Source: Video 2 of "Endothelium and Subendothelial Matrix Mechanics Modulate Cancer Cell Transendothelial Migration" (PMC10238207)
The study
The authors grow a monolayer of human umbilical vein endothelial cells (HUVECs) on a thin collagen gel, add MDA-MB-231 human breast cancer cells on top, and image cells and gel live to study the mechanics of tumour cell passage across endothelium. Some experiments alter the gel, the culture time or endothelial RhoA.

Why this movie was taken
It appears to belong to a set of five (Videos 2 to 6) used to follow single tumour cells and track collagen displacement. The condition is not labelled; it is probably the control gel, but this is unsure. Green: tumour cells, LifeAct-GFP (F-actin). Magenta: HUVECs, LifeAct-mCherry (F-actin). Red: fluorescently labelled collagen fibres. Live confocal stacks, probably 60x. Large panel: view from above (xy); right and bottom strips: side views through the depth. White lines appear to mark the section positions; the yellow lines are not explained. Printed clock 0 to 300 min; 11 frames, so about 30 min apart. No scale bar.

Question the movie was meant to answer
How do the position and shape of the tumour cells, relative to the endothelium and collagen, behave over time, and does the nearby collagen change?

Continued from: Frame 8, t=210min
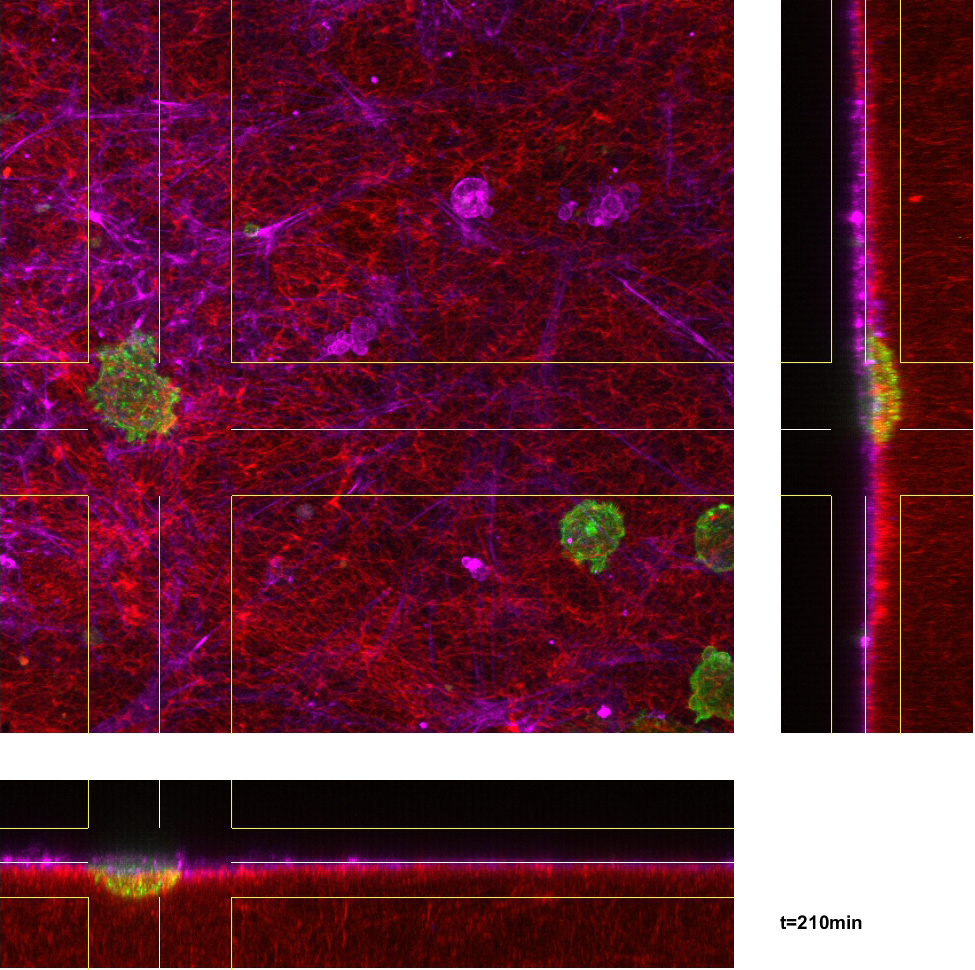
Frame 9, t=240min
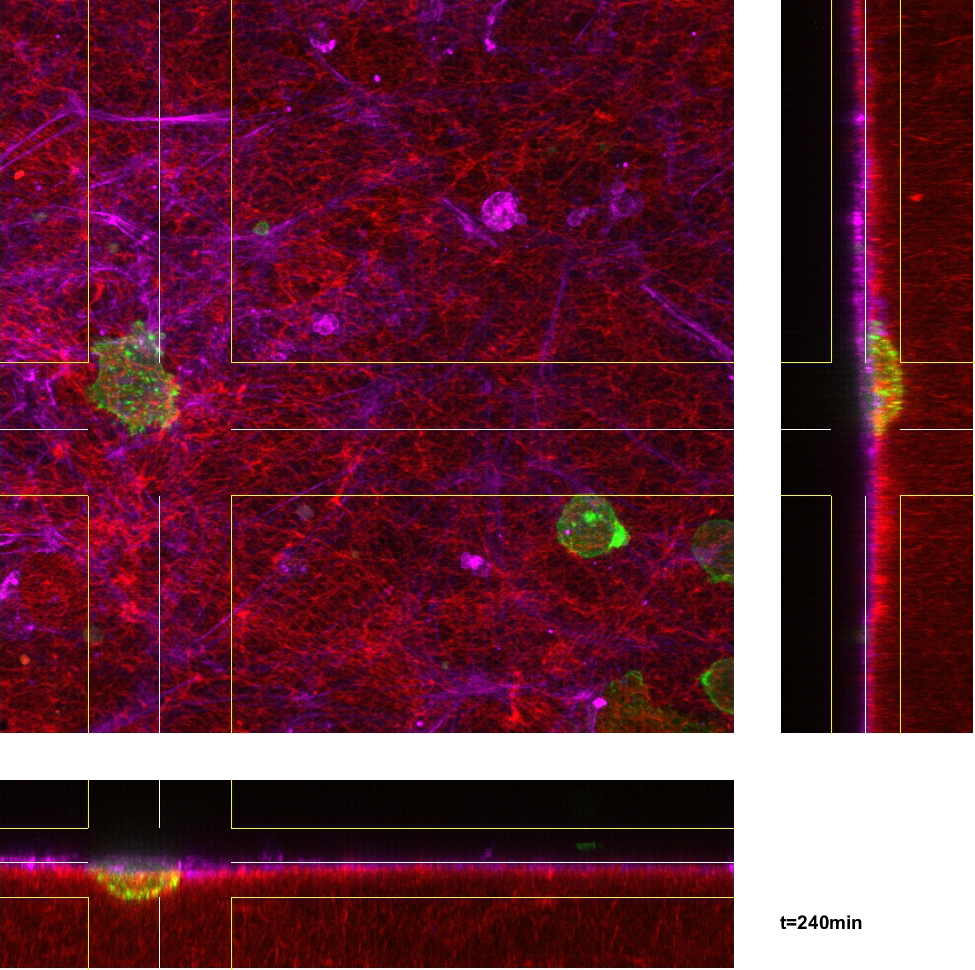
The sectioned tumour cell is now established beneath the HUVECs, and its activity has shifted from crossing to holding and exploring the matrix. Its lens sits in the upper collagen, at most marginally deeper, while from above its outline becomes more angular, with shallow concave edges between pointed corners. That shape suggests cortical tension held by a few collagen adhesions, though no adhesion marker shows them. Nearby fibres make no new inward movement, and those gathered along one flank stay condensed; a steady pull would move nothing further, so the cell may be holding tension rather than adding to it.

The mid-field cell gives a useful contrast. Its LifeAct-rich knob is replaced by a larger, denser one on another side while the body smooths, so its polarity remains unstable. Its edge now enters the side view clearly above the endothelium, the first direct evidence that this part is still lumenal. The broad, dim, ragged cell spreads further into view at the field edge; it resembles the crossed cell, but its depth is unknown.

Among the HUVECs, the recent star-shaped focus loosens as a long, straight stress-fibre bundle strengthens elsewhere, again redistributing tension. Two of the blebbed bodies shrink, as expected if dying cells are breaking up.

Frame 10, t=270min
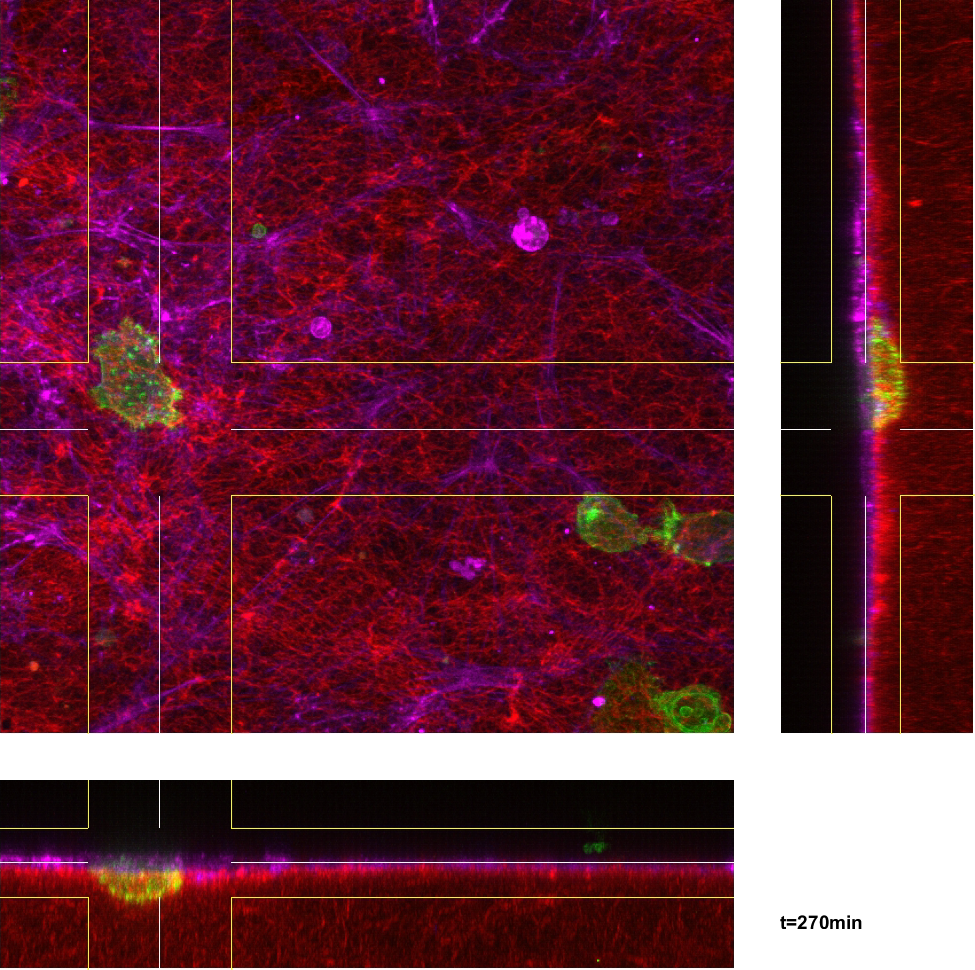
The sectioned tumour cell stays beneath the HUVECs without going deeper, so it appears to have paused after crossing rather than begun deep invasion. Its lens remains in the upper collagen, its outline narrows slightly, and its ragged edge and LifeAct puncta persist, so actin probably keeps turning over at matrix contacts. Surface collagen converges on its region again: fibres on one side move toward it by about a tenth of a rounded-cell diameter, with those on the other side nearly still. The shift is largest well beyond the cell, near where the HUVEC sheet has a widening gap, so endothelial contraction is a likelier cause than the paused tumour cell.

The mid-field cell now holds a direction. In place of the dense knob, it extends a tapered, knobbly process from the same side toward the neighbour, whose facing edge is actin-rich. They may be touching, or only overlapping in projection; they were already separate cells, so this is not division. Its sectioned edge remains lumenal. Near the field corner, a round cell with ring-like blebs or vacuoles now overlaps the broad, dim one. They may be two cells at different depths, or the lumenal body and basal foot of one.

Among the HUVECs, the straight bundle weakens while a small star-shaped focus forms elsewhere. The larger blebbed body shifts, a smaller one becomes a smooth sphere and a third is reduced to remnants, compatible with loosely attached dying cells.

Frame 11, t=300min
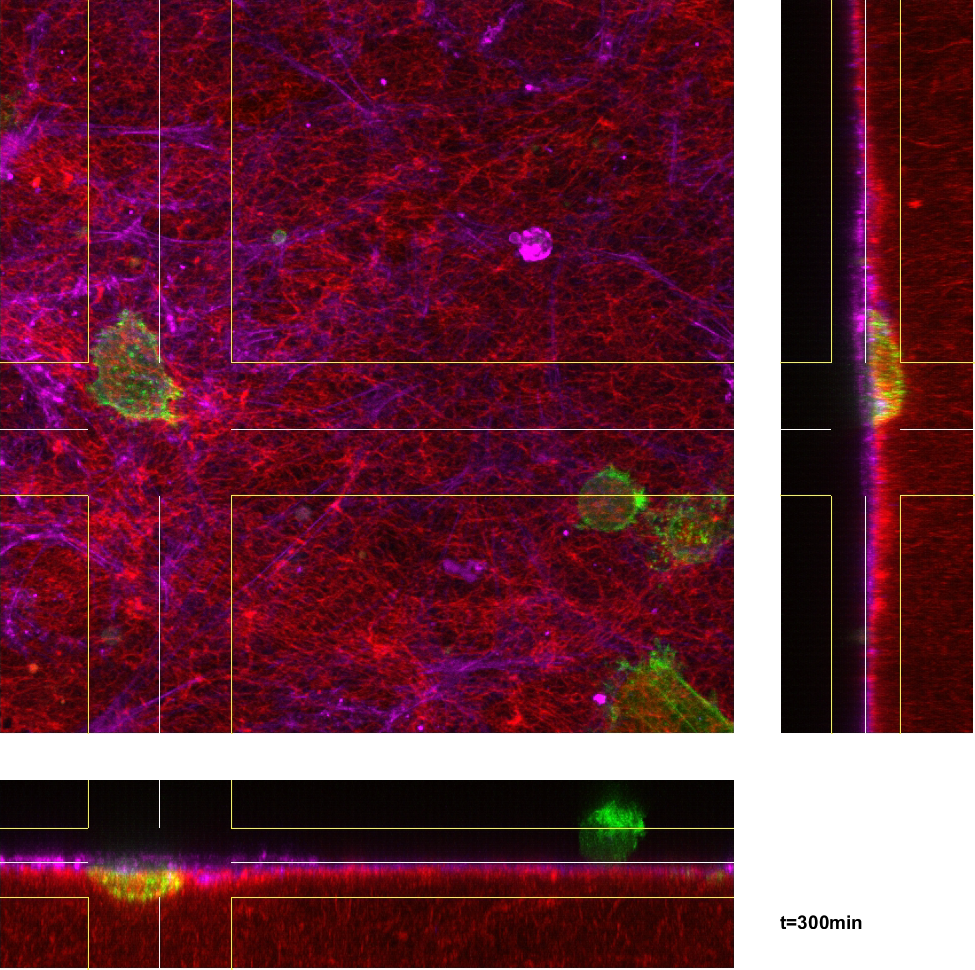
By the end, the sectioned tumour cell is stably lodged beneath the HUVECs. Its lens is no deeper, while short LifeAct-rich spikes persist at one corner, so it still probes the matrix. Those spikes reach into the bundle of condensed collagen along that flank, which has become denser, although the surrounding fibres show no further net convergence.

Crossing is not synchronous. The mid-field cell has withdrawn its process and rounded up, keeping a dense LifeAct patch on the side facing its neighbour; in section it stands wholly above the endothelium with an actin-rich upper cap, so five hours of protrusion and blebbing have not produced a breach. Its neighbour now shows a round body within a ragged, punctate LifeAct skirt, much like the first cell when its foot was spreading, and faint LifeAct appears at collagen level where its edge enters the slab, suggesting a second crossing.

Near the corner, the ringed round body is gone and the broad cell carries straight actin bundles, suggesting stronger tension. This favours one cell whose lumenal body has emptied into its basal foot, although a separate cell could have left.

The smooth HUVEC sphere has disappeared and the fragmented body is all but gone, consistent with shedding, while the largest blebbed body remains.

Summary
HUVECs form a contractile sheet on collagen, and tumour cells must open a path through it by remodelling their own actin. The followed tumour cell stayed round and lumenal from 0 to 60 min, with a LifeAct-rich cortex that kept changing sides. A small basal protrusion appeared at 90 min and became a foot beneath the endothelium by 120 min. By 150 min most of the body had passed into the upper collagen, leaving an actin-dense stub. The stub had gone by 180 min and the last spike by 210 min. The cell then remained a ragged lens beneath the sheet until 300 min, hardly deeper. Surface collagen around it was displaced and compressed mainly between 120 and 180 min, during the transfer. Basal adhesion and rear contraction probably drove the crossing, but neither force was measured.

Crossing was unsynchronised: the mid-field cell was still wholly lumenal at 300 min, while its neighbour may have begun crossing. HUVEC stress fibres rearranged throughout, gaps opened and some closed in the sheet, and some HUVECs blebbed and probably died.

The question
The tumour cell changed from a sphere above the endothelium (0 min) to a cell with a basal foot (90–120 min), then a broad lens beneath the sheet with a lumenal tail (150 min), then a lens alone (210–300 min). Its footprint widened about 1.5-fold, roughly doubling in area, by 150 min. Its body occupies space in the upper collagen, so it must have displaced, compacted or degraded some matrix.

The nearby collagen does change. From 120 to 150 min, fibres behind the cell moved toward it by about 14% of a rounded-cell diameter, and those ahead moved less in the same direction; from 150 to 180 min, fibres on one side moved in by about 10%. Each interval compressed the surrounding matrix by about 4% in area, against about 0.5% elsewhere, and fibres condensed along one flank. Distant collagen barely moved, so this is not stage drift. The timing suggests tumour-cell traction, but the cause is unproven: the region converged again at 240–270 min when the cell had paused, other areas also condensed, and in Video 1, where no tumour cells are shown, collagen under HUVECs also shifts unevenly over 30 min.

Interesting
1. The body moves through quickly after long, unstable probing, while the mid-field cell protrudes and blebs for five hours without breaching. A stable basal foothold may be the limiting step. Moderate confidence in the pattern, low in the cause. Test with faster imaging of many cells, adhesion and myosin reporters, and integrin or ROCK inhibition.

2. The crossed cell stops just under the HUVECs for at least 90 min. The endothelial–collagen interface may favour spreading, or dense matrix may block descent; crossed cells in Video 4 also spread at this interface. The pause is clear in this cell; its cause is a guess. Test with longer imaging, altered collagen density and protease inhibition.

3. Collagen compression peaks during body transfer and HUVEC stress fibres line the cell's edge at the same time. Tumour cell and endothelium may therefore pull on the same fibres. Moderate confidence in the timing, low in who pulls. Test by tracking collagen around many cells, crossing or not, with RhoA or myosin blocked in one cell type at a time.

4. HUVECs round up, bleb and sometimes vanish away from the crossing site, and gaps open in the sheet. This could reflect extrusion of dying cells and contraction of their neighbours, or a culture or imaging effect; similar blebbed bodies appear in Videos 3 and 4. Moderate confidence in death. Test with caspase and VE-cadherin reporters, with controls lacking tumour cells or receiving less light.

